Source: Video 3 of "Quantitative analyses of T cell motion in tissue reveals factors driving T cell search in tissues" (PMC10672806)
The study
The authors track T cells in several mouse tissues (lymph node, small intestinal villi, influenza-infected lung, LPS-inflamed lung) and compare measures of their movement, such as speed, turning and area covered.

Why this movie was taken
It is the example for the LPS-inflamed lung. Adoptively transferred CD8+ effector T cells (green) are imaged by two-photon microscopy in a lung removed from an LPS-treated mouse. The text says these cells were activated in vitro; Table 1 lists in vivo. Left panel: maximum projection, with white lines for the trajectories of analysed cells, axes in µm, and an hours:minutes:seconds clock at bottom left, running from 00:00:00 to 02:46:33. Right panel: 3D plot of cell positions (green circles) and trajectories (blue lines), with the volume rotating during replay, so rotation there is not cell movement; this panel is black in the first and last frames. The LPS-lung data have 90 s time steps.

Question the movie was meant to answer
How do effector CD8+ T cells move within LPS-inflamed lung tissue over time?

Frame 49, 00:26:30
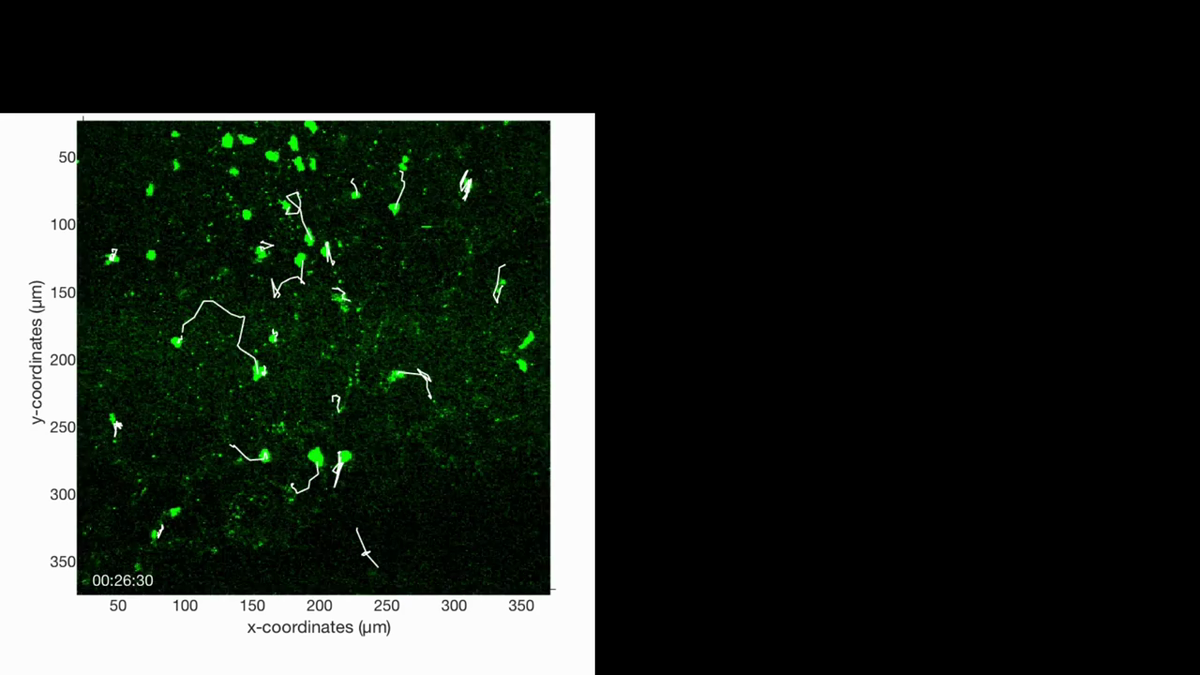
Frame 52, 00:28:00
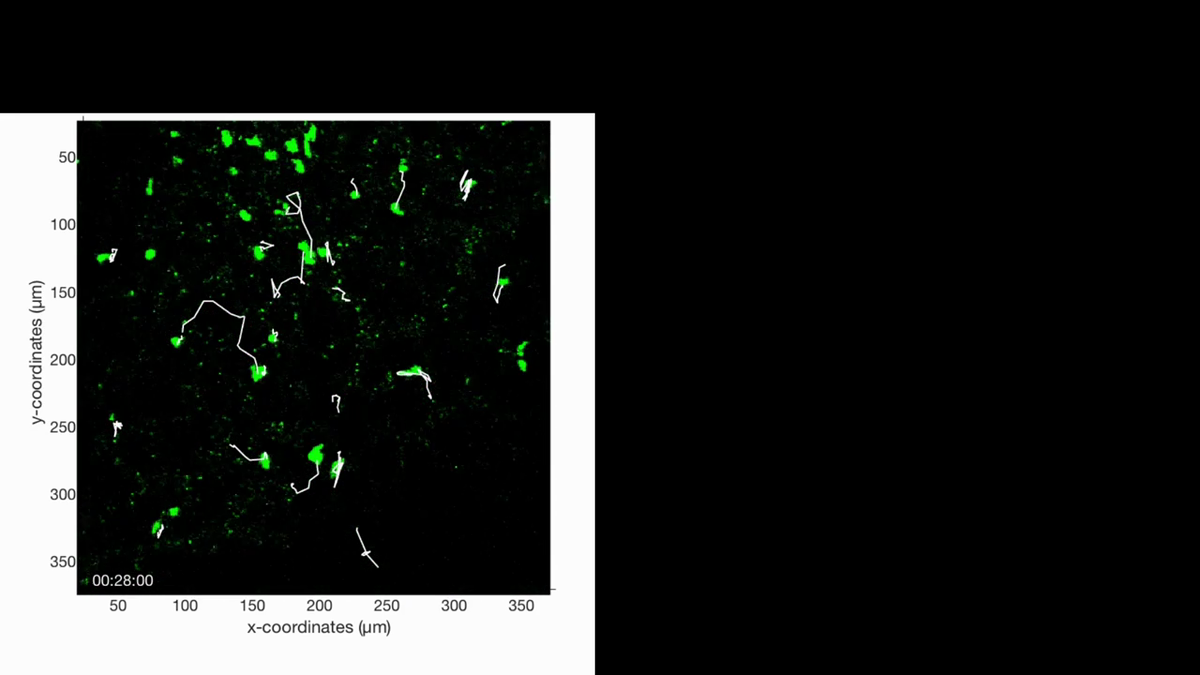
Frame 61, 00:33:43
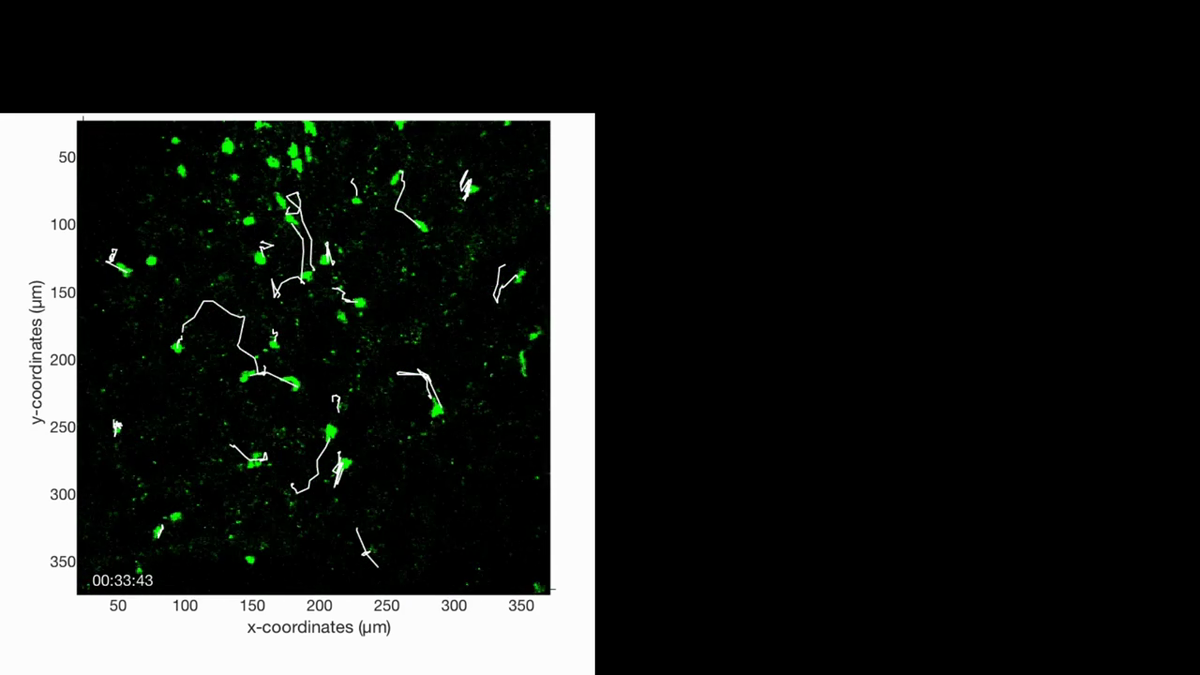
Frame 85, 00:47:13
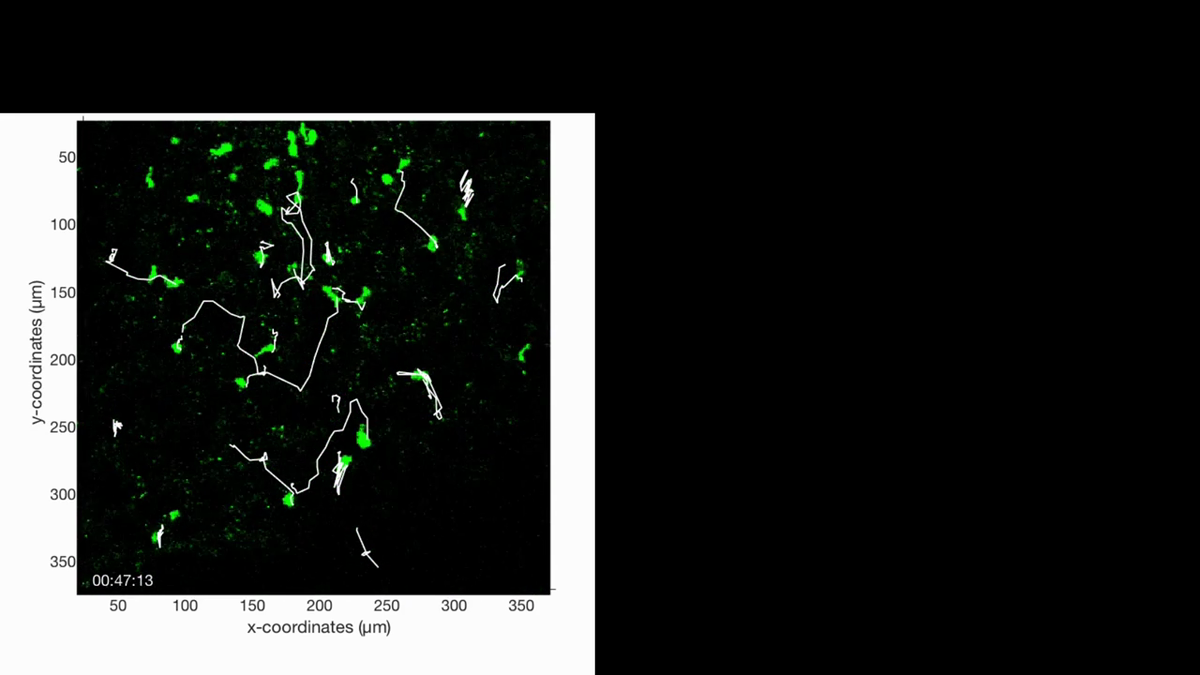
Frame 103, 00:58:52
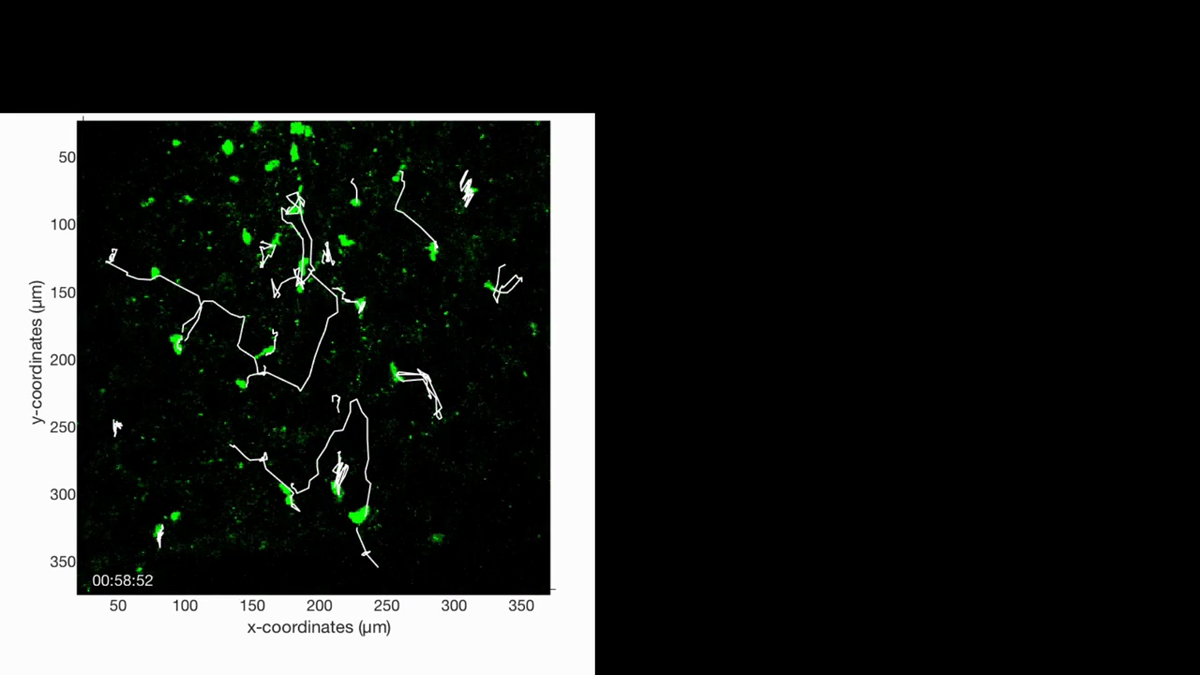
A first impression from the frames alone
Motile cell meets parked cell, and minutes later one leaves: contact-linked release from arrest, or a hand-over between cells. Seen: the same sequence recurs. A crawler arrives at a long-static cell, the two bodies overlap for minutes, then one leaves and one stays at or near the site, or both leave. The first rounded cell holds its place for about an hour and moves only after a crawler joins it (about frames 96-136). The second neighbour shifts roughly 10-15 µm only when the fastest cell's contact ends (frames 56-72). The shuttler leaves its line soon after overlapping the large cell. My notes treated each contact as merely transient and did not ask whether the static partner's state changed. Two readings matter. Contact may help trigger repolarisation, or the incoming cell may park while the parked cell runs. In the second case long tracks such as the fastest cell's could join two cells. Against a strict rule, the former partner appears to leave its site before reaching the mid-field cell, and other cells restart with no visible contact. Shared routes alone could also produce chance meetings.

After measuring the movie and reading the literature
Do parked T cells restart after being touched?
In one movie of inflamed mouse lung, crawling T cells ran into stopped T cells and three stopped cells shifted or left around such meetings, but only one clearly left for good, 17 of 26 restarts had no recent contact and some touched cells stayed, so contact is not shown to be the trigger.

Is a stopped T cell in inflamed lung set moving again when another T cell bumps into it, or do the two swap roles? The tests that would settle it, two colours and 3D positions, are not in this movie, so cause stays untested.

The meetings exist. At 94 true time points I followed each site after correcting drift. At the first rounded cell a crawler arrives at about 56 min, the bodies overlap, and both have left by 72 min, the resident having held its place for about 67 min. At the second, the resident is displaced 15 µm and parks again. At the left crawler's site the cell left behind sits about 9 µm away and stays about half an hour. So at three of five named sites a parked cell shifted around a visit, and at one it properly left. The shuttling cell was never parked, and the former partner set off before it reached the mid-field cell.

The rule fails in both directions. The first rounded cell was already touching the future fastest cell at the start, and stayed. The former partner was met again later and stayed. The left-hand cell finally left with nobody near. Outside the crowded top, 17 of 26 automatically scored restarts had no contact in the ten preceding time points (15 to 21 by threshold).

Evidence the other way is real but thin. Departures were more frequent after contact than without in every setting of the main movie (1.2-8.5 times), and above the time-shift null, with p from 0.002 to 0.30 over many uncorrected settings. The strict count is 4 of 6 contacted against 4 of 13 uncontacted spells, and per time point the ratio is 4.05 with an interval of 0.75-21.7. Flu lung gives 0.96-1.39, two of four settings below 0.05. That is a hint, not a demonstration.

Hand-over is only weakly testable. The fastest cell is large before its second meeting (90 µm2) and the leaver is large (80), while the parked cell is small before and after (41, 43). That leans against a swap there, but parked cells do shrink. Elsewhere identity cannot be told.

Mrass et al. already report cells that stand still for tens of minutes and then run, different cells on very similar paths, and a manual collision rule giving the track to the cell with consistent momentum. The source paper's passages and Figures 1, 3 and 5 pool motility and do not ask about contact; its other figures were not opened.

My reading: ordinary stop-and-go, with some pushing. Contact-aided release remains possible, at 15-18%.

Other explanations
1. Contact helps release arrest (about 18%). For: site B after about 67 min parked; the excess above. Against: exact CI includes 1 in all three cases computed; only 1 of the 4 strict contacted departures (B) is a clear outright departure (A and C re-park, the fourth, track 24, was not checked by eye); merges make automatic tracks swap and can create departures; three contacted cells stay.
2. Hand-over, the arriving cell parks and the parked cell runs (about 12% as the usual outcome; not excluded singly). For: the site-A stayer sits where the crawler had been; identities at B and D cannot be told. Against, leaning only: at C a small cell stays and a large one leaves as before. Size is confounded with state: the site-B crawler goes from about 60 to 43 µm2 when it later parks, so a halving at C is less likely but not excluded.
3. Pure projection, cells at different depths never touch (about 10%). For: maximum projection; at C the joint footprint is 85-93 µm2 at k16-18 against 101-128 when apart; the 3D panel is black in all frames sampled. Against: residents shift or deform at A, B and C.

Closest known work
Nearest opened: PMC5647329 (passages), same movie source: long stops then fast runs, shared paths, a collision rule. What is left as new is only the unproven question of whether a resident restarts after contact; I found no test of it there. PMC10672806 (opened, passages): pooled stop-and-go and confinement. Abstract only: PMC7669268, CTLs recruit distant T cells by homotypic chemokine signals when engaging tumour targets (attraction, antigen-driven); PMC6143661, LFA-1/ICAM-1 T cell aggregates in tumours (retention, the opposite sign); PMC4398973, repulsion after collision in Drosophila hemocytes.

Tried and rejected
A 3 µm contact gap missed the site-A contact, so 6 and 10 µm were also run; the crowded top (y<60 µm) was analysed with and without. Contact by gap alone, without merges, gave p 0.055-0.30. Body size as identity label dropped for A, B, D and kept only as a lean at C: parked cells shrink, white lines hide cell area, and 8-19% of bright pixels are near saturation. Repeated frames, drift and clock gaps checked; they do not create the meetings but blur timing at B and C. Not run: a spike-in power test and matched contact-free windows per cell; so the weak flu-lung and lymph-node results are not proof of absence. A Fisher line in a check used miscounted spells (4/7 v 4/12; correct 4/6 v 4/13) and is not used.

